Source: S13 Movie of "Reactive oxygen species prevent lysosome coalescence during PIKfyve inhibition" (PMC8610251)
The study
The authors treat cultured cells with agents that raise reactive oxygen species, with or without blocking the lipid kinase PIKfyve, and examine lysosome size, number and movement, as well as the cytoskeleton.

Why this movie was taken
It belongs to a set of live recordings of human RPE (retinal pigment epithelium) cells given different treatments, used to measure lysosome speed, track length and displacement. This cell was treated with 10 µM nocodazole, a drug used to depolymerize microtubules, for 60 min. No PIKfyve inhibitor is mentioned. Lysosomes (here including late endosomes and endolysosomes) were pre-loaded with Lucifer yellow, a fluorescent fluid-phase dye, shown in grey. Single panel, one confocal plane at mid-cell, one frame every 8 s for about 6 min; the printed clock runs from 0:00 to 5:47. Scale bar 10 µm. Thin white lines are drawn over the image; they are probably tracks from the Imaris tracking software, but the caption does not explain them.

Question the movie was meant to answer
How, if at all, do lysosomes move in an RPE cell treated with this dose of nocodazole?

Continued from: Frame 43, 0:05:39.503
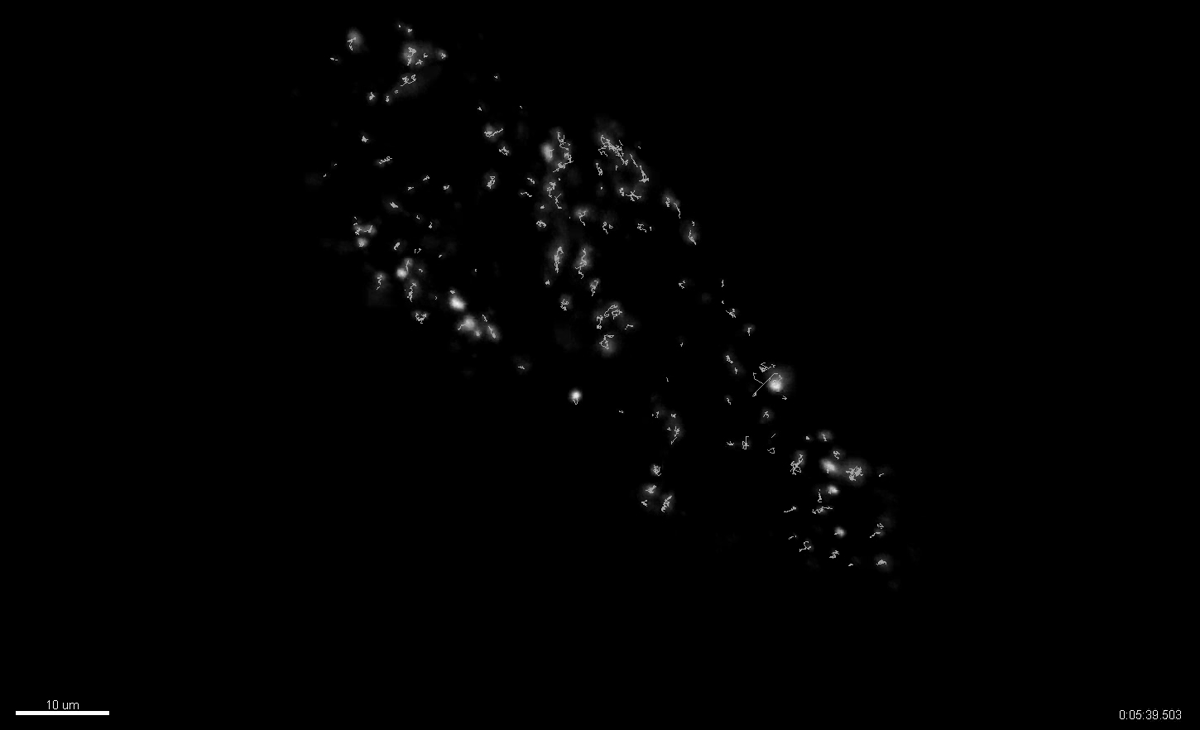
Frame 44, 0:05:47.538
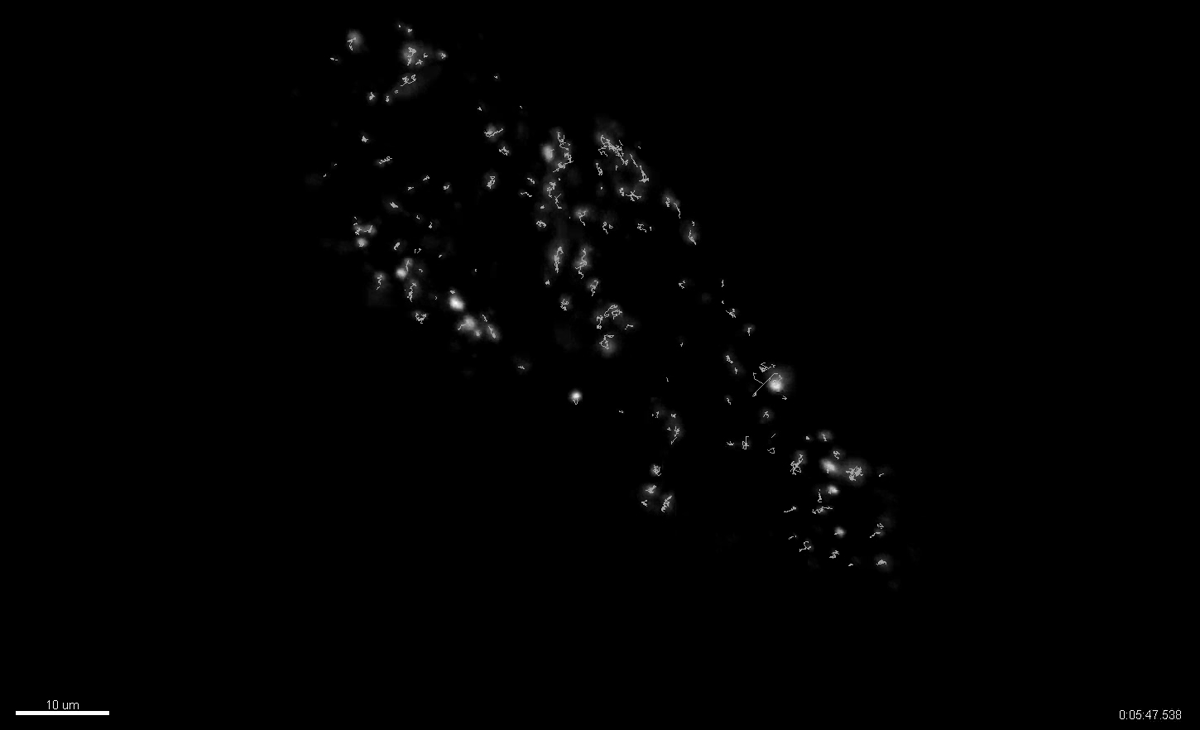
The lysosomes end the recording still caged. Over the last 8 s both the single lysosomes and the clusters hold their positions, and neither the isolated one near the cell's middle nor the one that seemed to jump moves measurably. The quiet interval adds little on its own, but it completes nearly 6 min in which no lysosome in focus was seen to make a sustained run.

For this cell, the answer is that lysosomes rattle, creep and share slow local shifts, mostly by tenths of a micrometre and at most by about 2 µm over the whole recording, while long-range traffic is nearly absent. Loss of microtubule tracks for kinesin and dynein remains the likeliest cause, with actomyosin and thermal agitation probably supplying the residual motion. The exceptions are near the straight segment: one jump of about 0.9 µm that was later undone, and a probable hop of about 1.9 µm by a blurred lysosome. Either may be an exchange of out-of-focus neighbours, or a few microtubules may survive. Runs shorter than the 8 s sampling, or outside the focal plane, could also have been missed.

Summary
Lucifer yellow fills the lumens of lysosomes and late endosomes, so it reports organelle position, while microtubules and motors stay unseen. In other mammalian cells, kinesin and dynein carry these organelles along microtubules for several micrometres. Here, after 60 min in nocodazole, the lysosomes begin as scattered puncta and loose clusters (0:00) and keep a recognisably similar arrangement through 0:56, 3:14, 4:50 and 5:47. Most end within about 1 µm of where they began, and many shift slowly in a shared direction by about 0.5 µm.

The isolated bright lysosome near mid-cell creeps about 0.5 µm, turns at about 2:01, moves back almost 1 µm by about 3:46 and then nearly stops. A lysosome in the central clusters creeps about 1.8 µm one way over the recording, at about 5 nm/s. One bright lysosome jumps about 0.9 µm by 3:14 and then drifts back almost to its 0:00 position. Beside it, a blurred lysosome probably hops about 1.9 µm between 4:03 and 4:11 and then stays put. Loss of most microtubule tracks probably explains the confinement, with thermal and actomyosin-driven agitation probably supplying the residual motion.

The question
The movie answers this partly. In this cell, lysosomes still jiggle, creep and rarely hop, but none in focus makes a visible sustained run over nearly 6 min. The similar arrangements at 0:00, 0:56, 3:14, 4:50 and 5:47 show this best, and the short, tangled lines agree: the isolated lysosome later follows the line drawn over it, so they are whole-recording tracks. The exceptions are the jump by 3:14 and the hop by 4:11, either of which may be an exchange of out-of-focus organelles, and the unexplained straight segment. This movie alone cannot show how much nocodazole reduced movement. In the paper's vehicle-treated RPE movie, lysosomes cross micrometres between frames and many tracks are long and straight; roughly 29% of bright spots there have no spot within 0.5 µm 8 s later, against about 8% here. That is one cell against one cell. Loss of microtubules is not shown, because there is no microtubule label, and runs between frames or out of focus could be missed.

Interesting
First, lysosomes at both cell ends, along one flank and in part of the middle shift about 0.15–0.35 µm in similar directions between 4:03 and 4:51, while the isolated one does not. This could reflect actomyosin deforming the cytoplasm, since nocodazole releases GEF-H1 and activates RhoA in other cells (PMC7399486). Confidence is low, because drift or cell rotation could contribute. Substrate beads plus ROCK or myosin II inhibition would test it.

Second, the jump and near-complete return, and the hop of a blurred neighbour beside the same straight segment, could mean a surviving microtubule, an elastic tether, brief free diffusion or organelle exchange. Tethering to the ER is known to slow endolysosomes (PMC8316374). Confidence in a true jump or hop is low to moderate. Fast volumetric imaging with labelled microtubules and ER would separate these.

Third, a few lysosomes are much brighter than their neighbours throughout. They may hold more dye, through greater delivery or fusion, or simply lie better in focus. The difference is clear, but its cause is uncertain. Z-stacks with a second, later-loaded tracer and a LAMP1 label would test whether bright lysosomes receive more cargo.

